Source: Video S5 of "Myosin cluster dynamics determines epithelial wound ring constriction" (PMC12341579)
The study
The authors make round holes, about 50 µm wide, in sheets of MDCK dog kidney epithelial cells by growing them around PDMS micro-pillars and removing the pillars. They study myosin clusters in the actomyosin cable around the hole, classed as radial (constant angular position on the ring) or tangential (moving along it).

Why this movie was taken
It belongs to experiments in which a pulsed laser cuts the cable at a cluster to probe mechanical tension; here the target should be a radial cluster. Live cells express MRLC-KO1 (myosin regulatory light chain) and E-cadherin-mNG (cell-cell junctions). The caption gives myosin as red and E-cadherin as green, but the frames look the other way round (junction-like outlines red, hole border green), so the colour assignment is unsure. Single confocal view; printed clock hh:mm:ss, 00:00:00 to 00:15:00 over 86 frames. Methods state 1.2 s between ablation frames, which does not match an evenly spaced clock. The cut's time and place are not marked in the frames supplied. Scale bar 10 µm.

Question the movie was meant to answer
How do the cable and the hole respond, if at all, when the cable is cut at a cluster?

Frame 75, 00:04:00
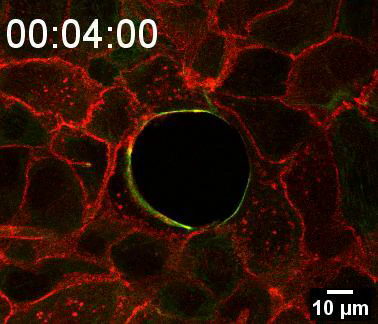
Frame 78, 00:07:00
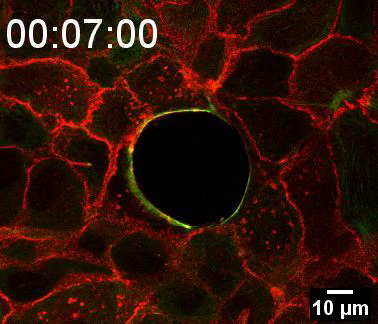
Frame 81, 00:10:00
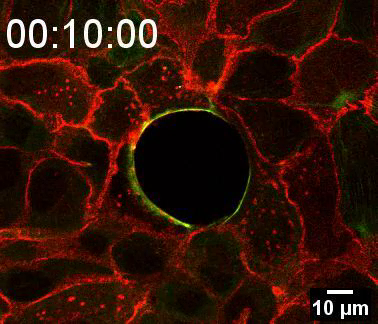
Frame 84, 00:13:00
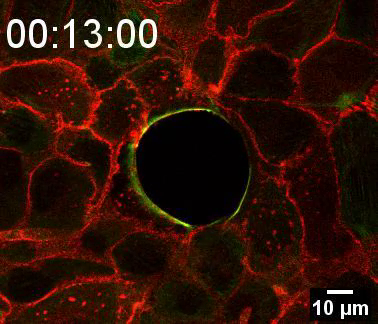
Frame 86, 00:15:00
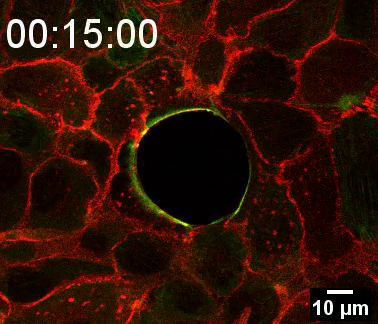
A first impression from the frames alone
A star-like myosin focus grows at a distant vertex during cable repair. The frames show only faint myosin at this vertex before and just after the cut. In the follow-up series a distinct patch brightens from about 2-5 min and persists to 15 min, beside an E-cadherin border with short comb-like spikes. In other epithelia, spiky junctions crossed by actomyosin bundles (focal adherens junctions) mark pulled contacts. My inference is that a remote cell builds a medial or vertex actomyosin aster, either as load redistributes after the cut or by coincidence. The notes followed only the ring and do not explain it. A focus shift or the tissue's own pulsatile contractility could look similar, and a faint precursor before the cut weakens a causal link.

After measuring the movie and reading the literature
Distant myosin patch probably unrelated to the cut
In one of one films of this cut, a myosin patch already visible far from the wound edge brightened afterwards, but similar patches were seen before the cut in a second film and beside one uncut hole, so the cut need not be the cause.

The cause of this patch cannot be tested with what is available. There is one event, one focal plane, no mock cut and no drift-corrected trace from before the cut.

What is seen is a local rise in myosin signal, in 1 of 1 follow-up of this cut. In a cell to the upper right of the hole, about 67 um from its centre, a fixed box goes from 13.6 to nearly 60 grey levels over about 12 minutes. E-cadherin signal in the box and myosin over the field change little. Of 1118 overlapping boxes outside the ring, none gains as much. Part of the first step falls at a change of series, where the whole field also brightens by about 14%.

The first description needs narrowing. The patch lies inside a cell beside the vertex, rays are not resolved, and a fainter patch is visible there before the cut. Spikes on the nearby border also predate the cut. I withdraw my earlier claim that the patch doubled before the cut: that measurement caught neighbouring fibres and drift. A simple box was flat before the cut and rose afterwards, which counts against coincidence. The peak also moved about 5 um, so calling the early and late patch the same is an inference.

The other films still weaken a link to the cut. Clear off-ring patches occur in 2 of 5 opened. In mmc4, one field with no ablation described, at least two radiating myosin stars form and fade in neighbouring cells. They move through overlapping measuring regions, so their growth rates are rough, and they are larger than the patch here. In mmc5, the one patch precedes the cut and does not grow afterwards, though display saturation and rescaling limit that comparison. In mmc8, filmed after ablation, bright spots appear near another hole; they were not measured.

I therefore favour spontaneous actomyosin condensation, at about 70%. A response to the cut (about 15%) and a focus or shape change (about 12%) remain possible.

In the source figures 1-3, supplement text and passages read, I found no account of off-ring patches; most supplementary images were not inspected. The nearest paper opened, PMC7877910, describes transient myosin pulses and bundles in U2OS cells. What remains new is their appearance beside MDCK wound rings in these few films. A count in cut, mock-cut and uncut rings with z-stacks would settle the question.

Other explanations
1. Response to the cut, mechanical or by signalling (about 15%). For: in this movie the rise comes only after the cut. Against: a patch was already there, no other box outside the ring gained as much, and patches occur without or before a cut in 2 of 5 other movies. The data do not refute it. 2. Focus or cell-shape change bringing a basal or apical pool into the plane (about 12%). For: single plane, about 3 px shift in each axis by frame 86, a step at the series change, and a patch that moves. Against: gradual local rise with nearly flat field and E-cadherin signal. 3. Scaling or bleaching (under 3%): contributes to the 71-72 step and to dimming in frames 9-70, but not to a 3.7-fold local gain. 4. Tension-loaded focal adherens junction: spikes predate the cut; vinculin not imaged, so untested.

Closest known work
PMC7877910 (nearest; opened in passages): myosin II pulses drive transient cortical actomyosin bundles that stabilise or collapse, and it cites pulses in epithelial and mesenchymal cells. Same: local myosin condensation. Differs: U2OS cells, no wound ring. PMC7043108 (review, opened in passages): pulsed medial actomyosin in epithelia, mostly embryos; says mammalian evidence is limited. PMC6171965 (abstract only): model of actin asters that form and disassemble. PMC4661603 (abstract only): focal adherens junctions under tension; related only to the border spikes. PMC12341579 (source, opened): clusters on the ring. What is left as new: such patches in MDCK cells off a wound ring, in these videos. Correction: my first version named an identifier (PMC4663603) that no search returned; it is removed.

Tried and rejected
Withdrawn: pre-cut doubling of the patch (window caught neighbouring fibres and drift). The automatic hole mask on mmc4 failed (area 0), so its brightest-spot list includes ring pixels and was not used; the hand-set regions that replaced it overlap. Global brightness and bleaching as sole cause were rejected. First scripts failed on an import. A search for distant myosin response to ablation returned no matching MDCK result.

